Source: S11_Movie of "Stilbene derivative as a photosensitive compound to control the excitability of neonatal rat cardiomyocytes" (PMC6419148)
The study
The authors grow confluent layers of heart muscle cells from 1–2-day-old Wistar rats and test how c-TAB, a stilbene compound with trans and cis forms, acts on their electrical excitability, with and without near-UV light (365 nm) and washing.

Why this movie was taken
It belongs to the set (S5–S11) on the cis form, made by irradiating c-TAB with UV before adding it to the cells at 50 µM. The file carries no description; from the file order it is probably the last step of one series: control, cis-c-TAB added, UV on the layer with cis-c-TAB present, then washout in c-TAB-free medium (this movie). The cells are loaded with Fluo-4, a calcium dye that brightens when calcium rises, so it is used to follow excitation. Single greyscale panel, filmed through a macro-view microscope. The methods give 50 frames per second, but many frames in this file are duplicates, so its true timing is uncertain. No clock or scale bar; whether the layer was electrically paced here is not stated.

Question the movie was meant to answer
What calcium activity, if any, does the layer show in this condition, and where and how does it change over time?

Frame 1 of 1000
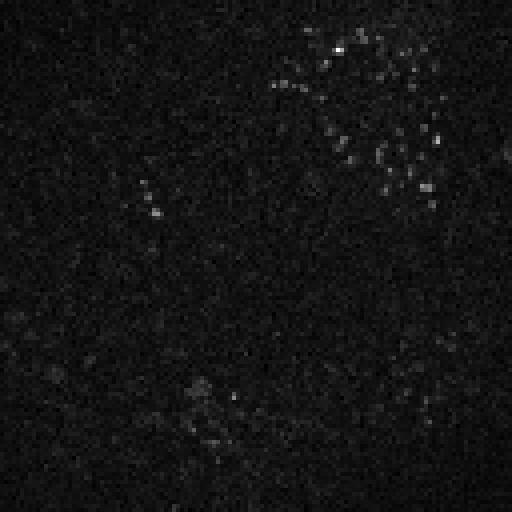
The tissue is a confluent sheet of neonatal rat ventricular-type heart muscle cells, probably with some fibroblasts among them, joined by gap junctions into one excitable layer. Normally a cell that fires opens its sodium channels, then L-type calcium channels; the entering calcium triggers more release from the sarcoplasmic reticulum, and current through the junctions brings the next cell to threshold. Fluo-4 would report this as a bright calcium front sweeping the layer, followed by dimming as SERCA and the sodium–calcium exchanger clear the calcium. c-TAB is an azobenzene-like photoswitch in purpose: its isomers are being tested for how strongly they suppress excitability. This movie probably asks whether washing out the cis form, after UV, leaves the layer able to conduct.

At this moment part of the layer is probably already excited. Bright points, about cell-sized or a little larger, lie in a broken arc around one upper region, with smaller groups on the opposite flank and in the lower layer. That arrangement suits ragged fronts in which only some cells signal strongly better than it suits randomly scattered damaged, calcium-overloaded or dye-rich cells, but one frame cannot show movement. The rest of the sheet sits at low Fluo-4 signal, so it is either resting or not excitable. Movement or steadiness over time will tell.

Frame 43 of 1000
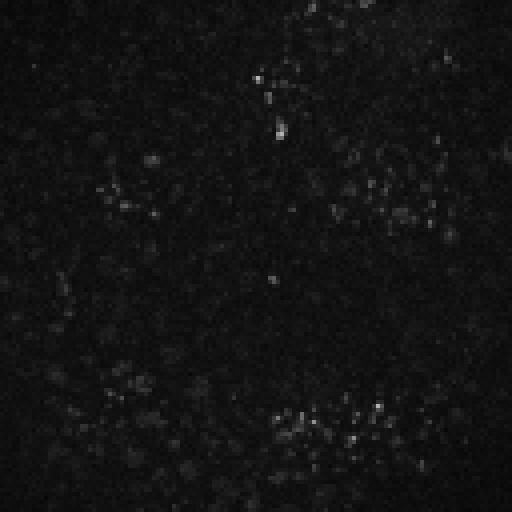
The layer is excitable in places: calcium activity passes from cell group to cell group in several patchy, broken fronts. In the large cluster, cells at the far edge dim while new cells brighten along its advancing edge, toward the middle of the layer. A side branch recruits two cells, then a third further along. Another group spreads sideways along the opposite part of the layer, and a small cluster extends by a few cells. The points of the opening frame were therefore active cells within moving fronts, not fixed damaged ones.

Cells brighten quickly and fade more slowly, as expected when triggered release is followed by SERCA and exchanger clearance. The sparse recruitment suggests that many cells stay below threshold, perhaps because residual drug or UV injury weakens sodium or calcium current, or coupling is poor. Weaker transients in the dark cells could be hidden, and slow non-electrical calcium waves remain possible, since true speed is unknown. One isolated cell also lights up in the central quiet region without recruiting visible neighbours.

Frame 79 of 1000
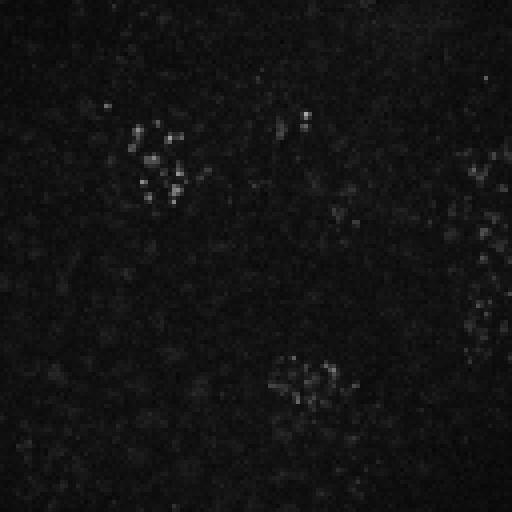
A new focus starts up in the sheet. One cell that was just brightening at the last note reaches its peak, and its neighbours then fire one after another: first a cell beside it, then a pair on one flank, then cells on the other sides, until a loose cluster of about a dozen surrounds the still-lit starter. The order suggests outward spread from that cell, probably an automatic myocyte or one re-excited by the fading group next to it. The stepwise recruitment with dark gaps fits weak coupling or reduced inward current.

The older fronts keep travelling. The lower one advances toward the middle as cells behind it dim, and the side group moves to the sheet's edge, where a second patch lights up and nearly joins it. The lone central cell fades without recruiting visible neighbours, consistent with failed propagation. Excitability therefore persists at several sites, but without one coordinated wave.

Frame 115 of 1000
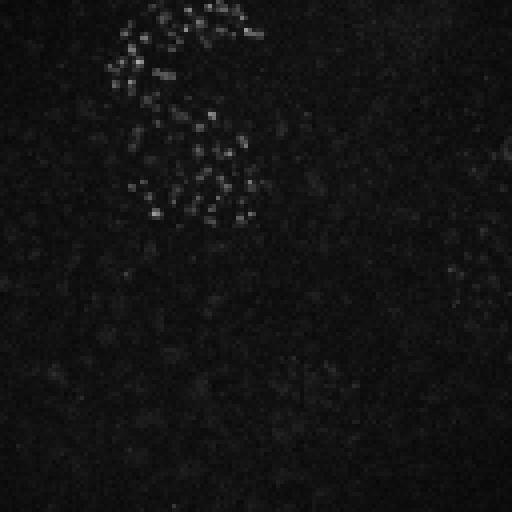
The new focus has grown into the layer's main wave, while the older fronts die out. Around the starter cell, neighbours keep firing in sequence toward the middle of the sheet; the starter and its first followers then dim, so activity is travelling, not just accumulating. Spread is uneven: the outward flank gains only a few cells, perhaps because cells there are refractory, poorly coupled or less excitable.

A second group lights up near the sheet's upper margin before the first reaches it. It spreads sideways and downward, and cells between the two then fire, joining them into a broken arc around a quiet pocket. This group could be another automatic focus, a wave entering from outside the field, or propagation through cells too dim to see. The arc might curl into re-entry, but no circuit is visible yet.

The lower front stops recruiting and fades in place, while the side group adds only a few inward cells before fading, consistent with conduction block.

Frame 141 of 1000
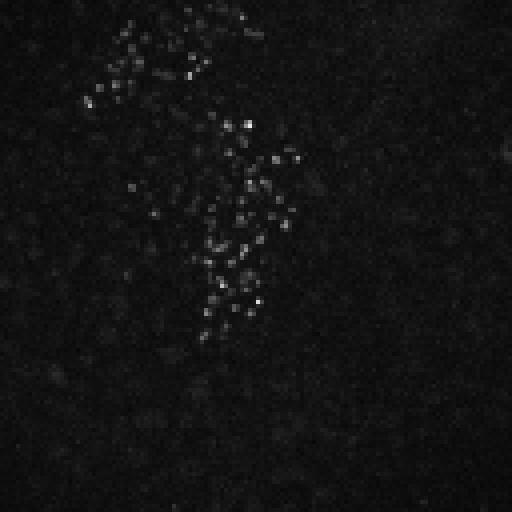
The main wave has moved off its origin and now runs toward the middle of the layer. Cells on its leading flank brighten while the starter's region dims behind them, apart from a couple of slowly fading cells on the outward flank.

Ahead of it, a small separate group fires across a dark gap. The gap cells then light up and fuse the two into one long front, with a few more cells recruited beyond. The group could be a second automatic focus, but activation through dim or out-of-sight pathways, with the gap cells firing late, would look the same. Delayed, patchy recruitment of this kind suits weak coupling or reduced inward current.

The upper group fades near the margin, yet passes activity two ways: to cells on its outward side, and to a few at the edge of the quiet pocket. The bridge to the main wave has faded, so the arc is splitting into two fronts. Re-entry remains possible, since each has free edges, but no cell group has visibly been re-excited.

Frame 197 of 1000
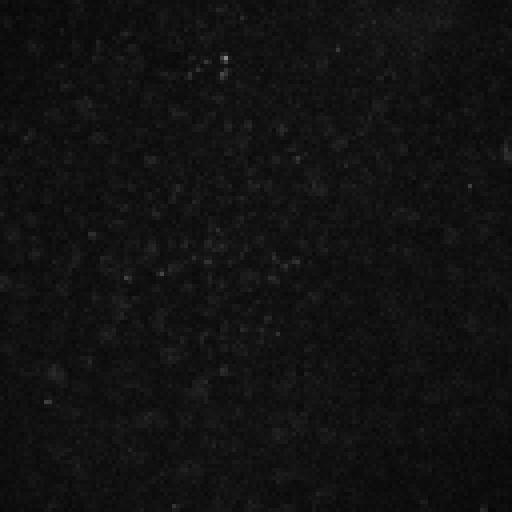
The main wave fades in the middle of the sheet and the layer falls almost silent. At first it still recruits: cells on both flanks of its leading part fire, then a few more beyond its tip. After that, recruitment nearly stops and the active cells fade where they are, so conduction has either been blocked or become too slow and sparse to follow here. The cells ahead may receive too little depolarising current through weak junctions, have reduced inward current from residual drug or UV injury, or still be refractory after the earlier lower front; these frames cannot separate the causes.

Near the upper margin, the outward branch fades without a successor. The small group by the quiet pocket gains a couple of neighbours, which are now among the last bright cells, but passes activity no further. The re-entry I raised earlier therefore did not develop in this episode.

The gradual dimming suits calcium clearance by SERCA and the exchanger. A few scattered cells brighten late, some of them just beyond the outward flank where the main wave stalled, so local excitability remains and slow leakage of activity past the stalled front is possible.

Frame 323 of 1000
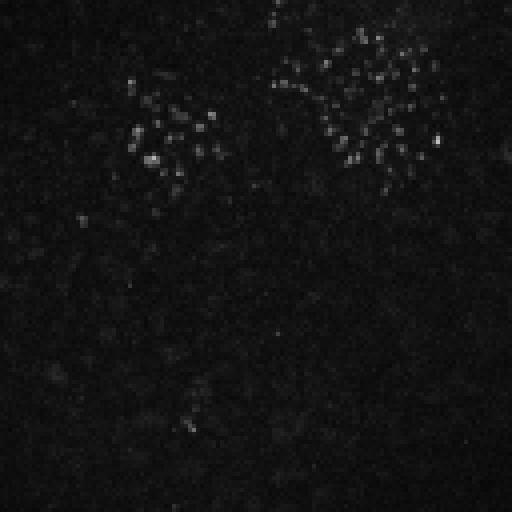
The layer re-excites itself after the pause, so the silence was a lull and not lasting loss of excitability. A cluster fires first in the mid-layer, beside the flank where the main wave had stalled. It starts at the late scattered cells, spreads upward and sideways through about twenty cells, then fades. Delayed continuation of the stalled wave could explain this, though a local focus is possible.

Larger activity then starts at separate sites. Cells at the upper margin fire, perhaps from a wave entering the field, and a second group soon lights up further inside. Each recruits cells toward the other until they fuse into one patch of several dozen cells, now advancing toward the middle. Across the quiet zone, one elongated cell fires, followed by neighbours below it and then inward. A tiny group also appears in the lower layer.

These are repeat firings. The cells across the quiet zone are those that started the first main wave, about 240 frames earlier, and most cells of the fused patch were already lit in the opening frames. Rest probably let sodium channels recover and the sarcoplasmic reticulum refill. The elongated cell was not the first starter, so a single fixed pacemaker cell is unlikely. Multiple origins still argue against one coordinated beat.

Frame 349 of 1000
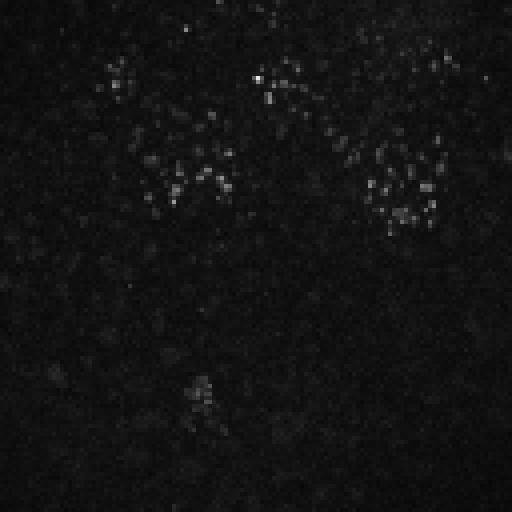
Two separate fronts travel toward the middle of the layer, then both lose speed. In the fused patch, cells near the upper margin dim while cells along the inner edge fire, so excitation moves on and leaves recovering cells behind. Recruitment there is brisk at first, then nearly stops. Other groups keep gaining cells, so this is not simply repeated frames; probably the front is too weak to bring the next cells to threshold, though slow conduction is not excluded.

The group across the quiet zone also shifts inward, its newest cells forming a ragged arc. Two strongly signalling cells fire on the patch's facing flank, but no visible bridge joins the fronts. Behind the second group's origin, a small cluster fires late, perhaps by delayed backward spread or from its own focus.

In the lower layer, the first cells fade as dimmer neighbours above them brighten, giving slow local spread. The group across the quiet zone retraces its first passage, its cells refiring roughly 215–255 frames after their last transient. That is clear repeat firing, but no visible front led back to its starters, so a recurring focus, entry through dim cells and re-entry all remain open.

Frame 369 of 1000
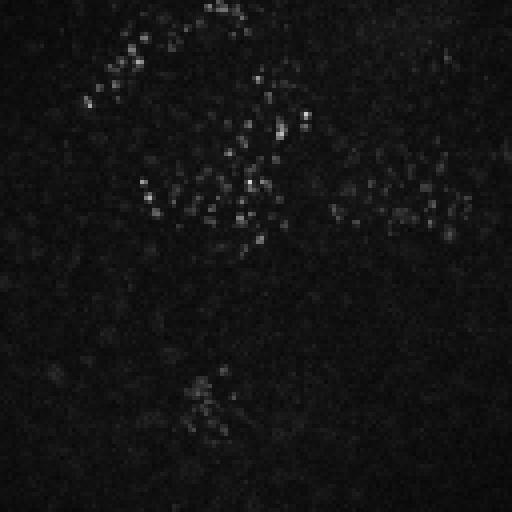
The two main fronts now meet, so the slowing I described was a delay rather than complete block. On the fused patch's facing flank, two more strongly signalling cell spots light up in turn. Meanwhile the group across the quiet zone gains cells on its inner, lower side, then upward along that side. Last, cells in the gap fire and link the groups into a broken band. These late cells were probably excited by current converging from both sides, though weak cells fed by either front alone would look the same.

The core of the patch dims as calcium is cleared, while a few cells fire at its inner and outer edges, so some spread continues both ways.

Behind the second group, the small cluster spreads outward and toward the upper margin. Margin cells brighten before the gap between them fills, so a wave entering the field or a separate focus may contribute. The lower group adds only a few cells around its edges. Several fronts therefore coexist. Many of their cells also fired in the first episode, but no front visibly returned to them through a closed path, so repeat firing alone does not show re-entry.

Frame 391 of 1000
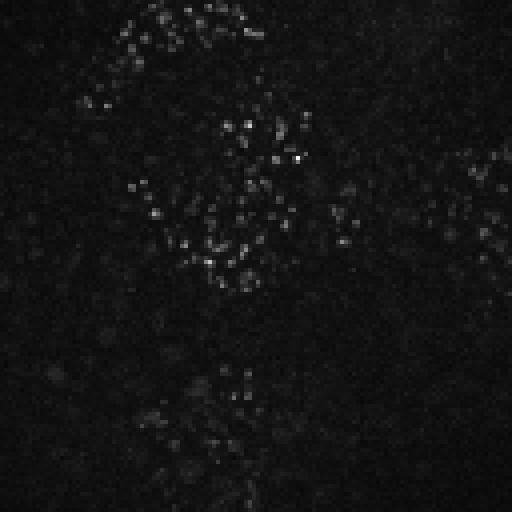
The joined activity now advances as a new front toward the middle of the layer. Along its lower edge, cells fire in a short arc; the arc lengthens sideways, and another tier fires beyond it. A separate strand of cells on the outward flank gains followers that bring it almost up to this arc. Activation is still cell by cell, as expected with weak coupling or reduced inward current. On the facing flank, two or three strongly signalling cells fire late, probably along slow side paths.

In the rest of the fused patch, inner cells dim while cells nearer the sheet's side edge brighten, so a second front runs outward.

In the lower layer, the first cells fade while a loose ring of cells around them fires. That spread in several directions supports a local focus there. The upper-margin cluster fills in as its trailing end dims. Most cells firing now have fired before, typically about 240–370 frames earlier, and the main front again runs from the upper layer toward the middle. The route is thus being reused, but with no visible return path, separate foci or entry from outside remain likelier than re-entry.

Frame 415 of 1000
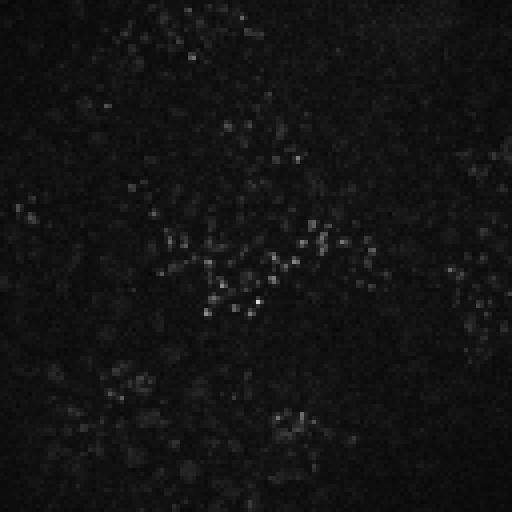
The main front widens and moves on toward the middle of the layer. Cells between the central arc and the strongly signalling cells on its facing flank fire in turn and join them into one long, broken front, with a few more recruited beyond. At the leading tip one cell fires alone across a dark gap, then several cells beside it follow, as if current reached it through neighbours too dim to see. Late in the interval the tip gains almost no cells, so conduction there is slowing or failing, while cells behind the front dim as calcium is cleared.

The front near the sheet's side edge turns downward along that edge as its earlier cells fade. In the lower layer, the ring I described fades and new clusters fire farther out on both sides, strengthening the case for spread from a local focus, though separate foci could mimic this.

The upper-margin cluster decays with only one clear late recruit. A small group at the opposite side edge fires apart from any visible front, perhaps from a new focus or a wave entering the field.

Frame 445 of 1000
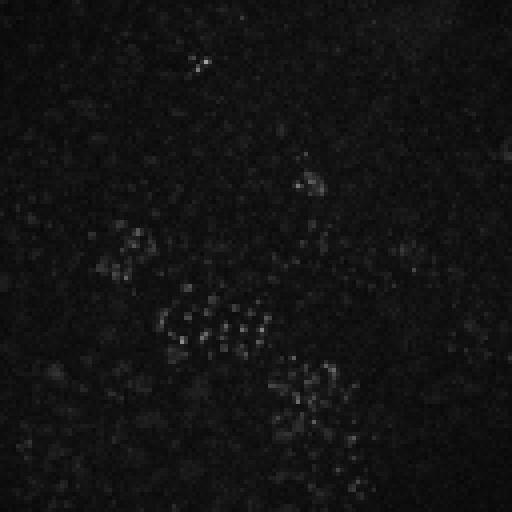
The main front conducts again past the tip I judged to be slowing or failing, so that was another delay. First a cell or two fire beyond the tip, then one farther outward; cells between and inward follow, filling a loose cluster. The long trailing band fades as calcium is cleared. Recruitment then nearly stops, with only a few late cells on the outward side.

Activity also splits sideways: a separate group fires on the front's outward flank and extends downward toward the sheet's side edge. In the lower layer, the focus spreads both up and down, and its upper cells now approach the main cluster. If they meet, refractory tissue would probably extinguish both.

Behind the main front, a compact group lights up inside the earlier fused patch, and one lingering cell near the upper margin gains a few neighbours. These could be late side-path activation, new foci or re-excitation. About two thirds of the cells firing now have fired before. The outward-flank group is the cluster that fired during the first lull, but it then spread upward and now recruits downward. The same cells can thus be entered from opposite sides, which argues against one fixed circuit. The opposite side-edge front fades.

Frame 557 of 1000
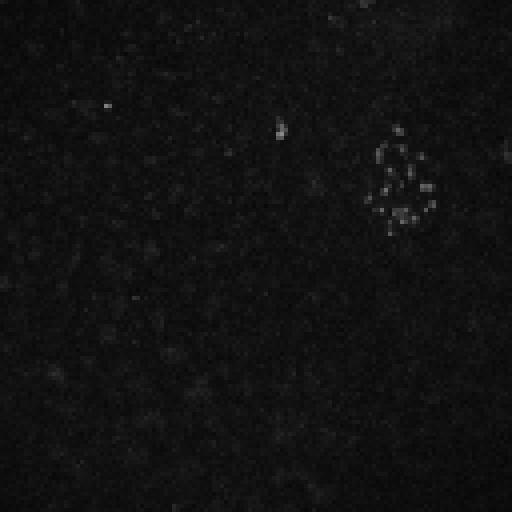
The layer finishes its second burst, falls almost silent again, then begins a third. The main cluster and lower group fade along their facing edges with no front emerging, which fits the mutual extinction I predicted, though separate block would look the same. The outward-flank group lasts longest, recruiting cells downward and toward the main cluster before it stalls. The compact group inside the old patch simply decays, and the upper-margin cells shift sideways slightly before fading; neither starts re-entry.

After near-silence, with only one or two isolated cells signalling, three cells fire on the far side of the sheet. About twenty more follow, mostly toward the middle, while the starters stay lit. With no live front nearby, an automatic focus now looks likelier than re-entry, although a margin cell fires alongside the starters, so entry from outside remains possible. Two isolated cells elsewhere also fire without clear followers. Recovery during the lull probably restored excitability, but recruitment is still patchy.

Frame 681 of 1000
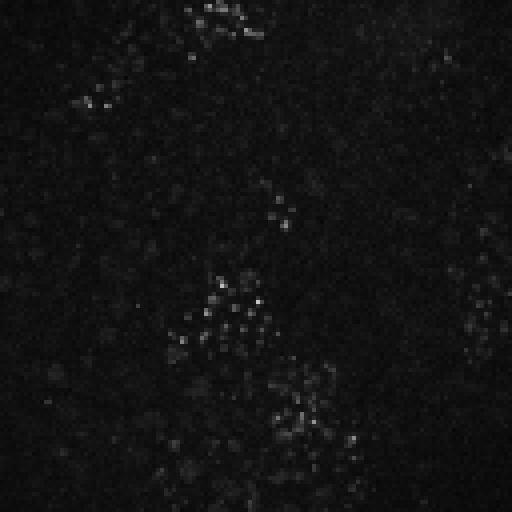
The third burst becomes two spreading activations, with no single beat. The isolated cell I described as lacking clear followers does recruit neighbours on both sides, so it looks like a second focus or an early site fed through dim cells. The far-side cluster extends toward it and the two fuse into an arc, which runs to the upper margin while both origins dim. That is the reverse of the second burst, when the same patch fired from the upper margin downward. Near that margin another group fires and sends a strand downward, and a small front travels along the far side edge; both could be continuations through poorly visible cells.

Meanwhile, a compact focus fires in the quiet lower layer with no visible front beside it. Its first cells are the ones that led the lower spread of the second burst, 268 frames earlier, so a stable local focus is now likely. Cells around it follow inward, outward and toward the lower margin as the starter fades. This time an inward front forms and widens, and a few cells fire ahead of it across a dark gap, probably because the middle is now rested and not occupied by another front. Dark gaps still suggest weak coupling or reduced inward current, and no re-entrant circuit is visible.

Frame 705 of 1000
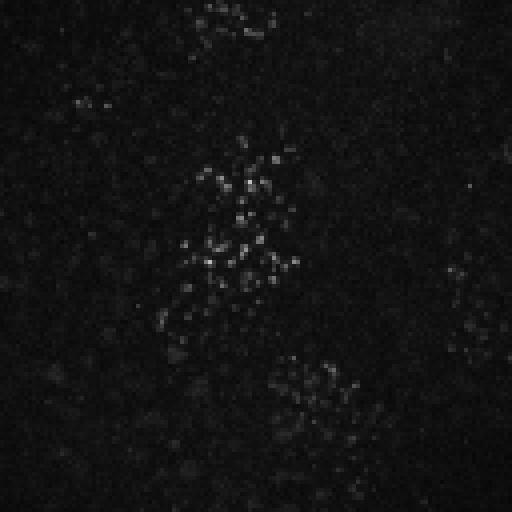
The lower-layer wave now breaks through into the middle of the sheet and becomes the dominant front of this burst. The few cells that had fired ahead across the dark gap recruit neighbours on their inner side; then cells within the gap fire and join them to the wave behind. From this bridge, excitation fans out to both flanks and onward toward the upper margin, while the first cells ahead and the wave's rear dim as calcium is cleared. Late gap filling probably means that current travelled through poorly visible cells, or that gap cells needed input from both ends to reach threshold; a separate focus ahead is less likely but possible.

An outward-flank cell also fires late behind the front. Elsewhere, the focus's other branch fades after a few outward recruits, the far-side edge activity shifts slightly inward, and the upper-margin groups decay with only one or two new cells. Conduction is thus sustained in one direction but patchy, with no circuit returning to the recovered rear.

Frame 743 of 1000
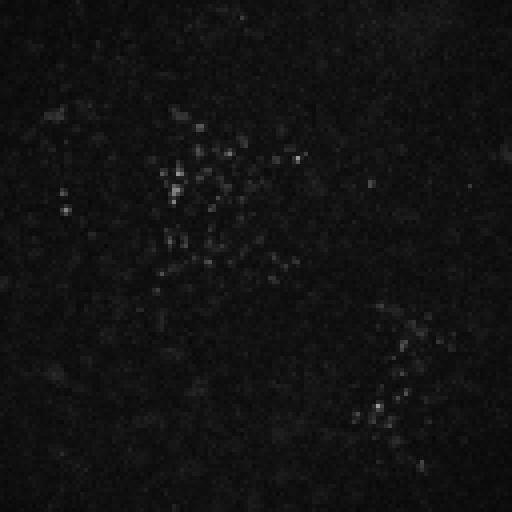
The dominant wave loses its drive toward the upper margin and survives mainly by turning sideways. A strongly signalling cell fires at its inner tip but gains almost no followers. Several cells then fire on the outward flank, and later a brighter cluster lights up higher on that flank and extends toward the upper margin, while the wave's core dims as calcium is cleared. Forward cells may be refractory from earlier activity in this burst, or get too little current through weak junctions.

The focus's outward branch had not ended, as I suggested: as the old lower cells fade, a compact cluster fires beside them. Cells then fire from it toward the far side edge and, more sparsely, toward the lower margin. The upward strand links with the last edge cells and bends inward, probably fed from both sides, though a new focus is possible. This curved path could seed re-entry, but no same-cell repeat is clear.

Near the opposite edge, a few cells fire as their predecessors fade, and one isolated cell fires late in the quiet inner region.

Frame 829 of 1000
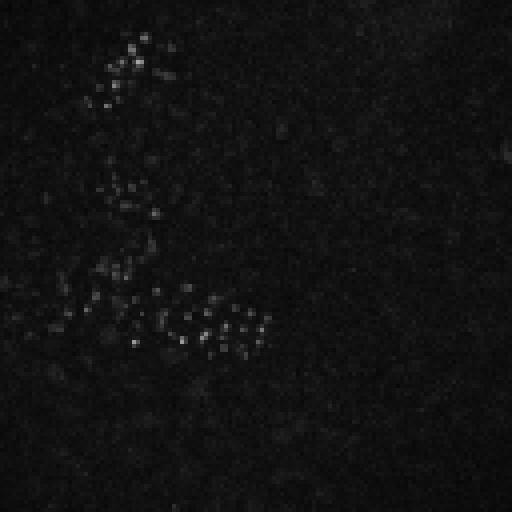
The layer now re-excites tissue behind the dominant wave. One cell near the side edge, below the outward flank, brightens first; a few neighbours follow, then one farther inward. Recruitment then accelerates into a broad band running toward the middle, with a strand turning up toward the upper layer as the first cells dim. Nearly half of the band's cells had fired in the dominant wave and faded, and they now fire again after only about 110–175 frames, sooner than most cells have refired so far. Sodium channels and the reticulum can therefore recover within that span. A new focus or entry from the edge is the simplest source; return of the earlier wave through dim cells is possible, but no closed circuit is visible.

The flank front splits: one part keeps firing toward the upper margin, while the other shifts outward and fades. On the far side, the curved path I suggested might seed re-entry separates into two groups, and both die out. The isolated inner cell fades without followers.

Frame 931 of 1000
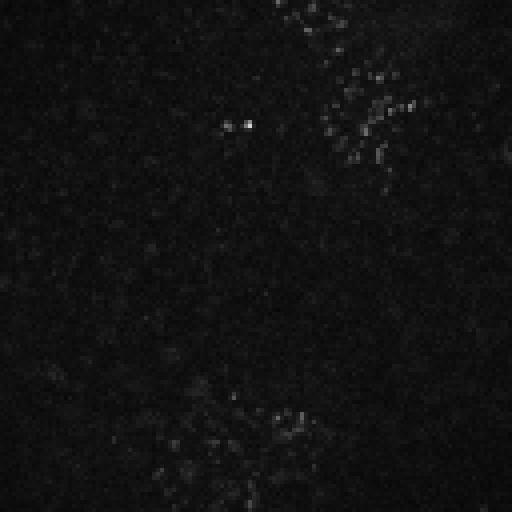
The re-excited band runs out in the middle of the layer, and the layer starts again at other sites. Cells at the band's inner tip fire strongly, then fade with few followers. A couple fire just below, and next to them a compact lower group lights up. It sends strands downward, then spreads sideways and to the lower margin while its origin dims. Its starters are the same cells that led the lower spread in the second and third bursts, and the three starts are almost evenly spaced, 266–268 frames apart. That regularity favours a stable focus over chance arrival of the band; an automatic myocyte group is the simplest reading, although external pacing there or a hidden circuit could also keep such time.

The upper front travels along to the upper margin and fades there. On the far side, an edge cluster fires and decays with little visible spread. A small group farther inward then lights up, extends as two limbs toward the upper margin, and joins cells firing from that margin, so it was probably fed from more than one side. A bright central pair fires without clear followers.

Calcium clearance thus quiets one region as another fires. The band's repeat firing develops no visible circuit, so multiple foci or entry from outside remain likelier than re-entry.

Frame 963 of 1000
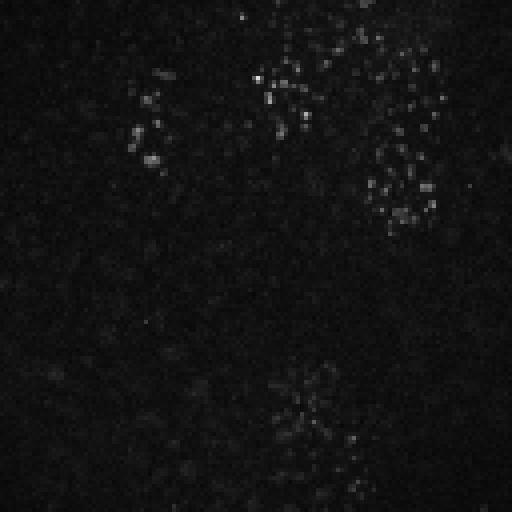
The upper activity becomes the leading wave and splits into two branches. One runs down along the far side toward the middle of the layer, cell group by cell group, while its origin dims; its tip then gains almost no cells, so conduction there is delayed or failing. The other starts as a short strand on the inner flank, strengthens, then recruits cells inward and downward toward the site of the now-faded central pair, which may be refractory or recovering.

Beyond that pair, one cell brightens, then neighbours above and below form a short chain. My earlier note gave the pair no followers; this chain may be one, fed through dim cells, though a new focus is equally plausible.

In the lower layer, the older cells fade as the group shifts sideways, and late on, a loose set of weakly signalling cells fires above it, toward the middle. Washed tissue thus still conducts, but patchily, with no visible circuit.

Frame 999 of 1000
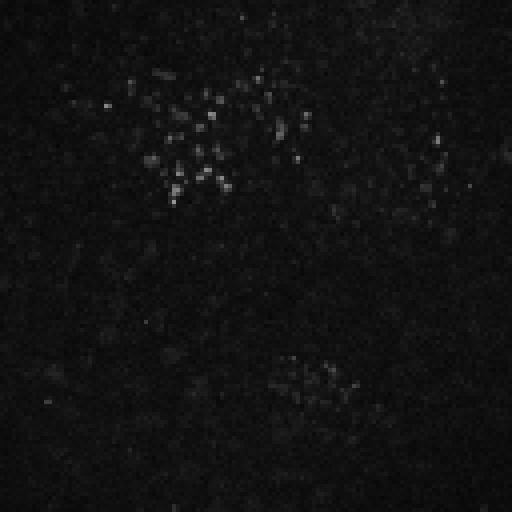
The short chain becomes the leading wave, so it is more than late followers of one pair. Cells on its inner flank fire one after another, then cells farther down, until a ragged arc advances toward the middle while the first cells dim. A few cells also fire on its outward side. Late on, weakly signalling cells in the gap toward the inner-flank group brighten and nearly join the two, perhaps excited from both sides. The inner-flank group itself mostly fades, with one late cell below it.

The far-side branch does not resume: its tip fades and only a few edge cells fire, so conduction there probably failed this time. The lower set strengthens, extends a little sideways, then decays before reaching the middle.

The movie thus ends with the presumed washout layer still excitable, but firing as shifting, patchy fronts rather than one coordinated wave. Residual drug, UV injury or weak coupling could each explain this, and no re-entrant circuit was shown.

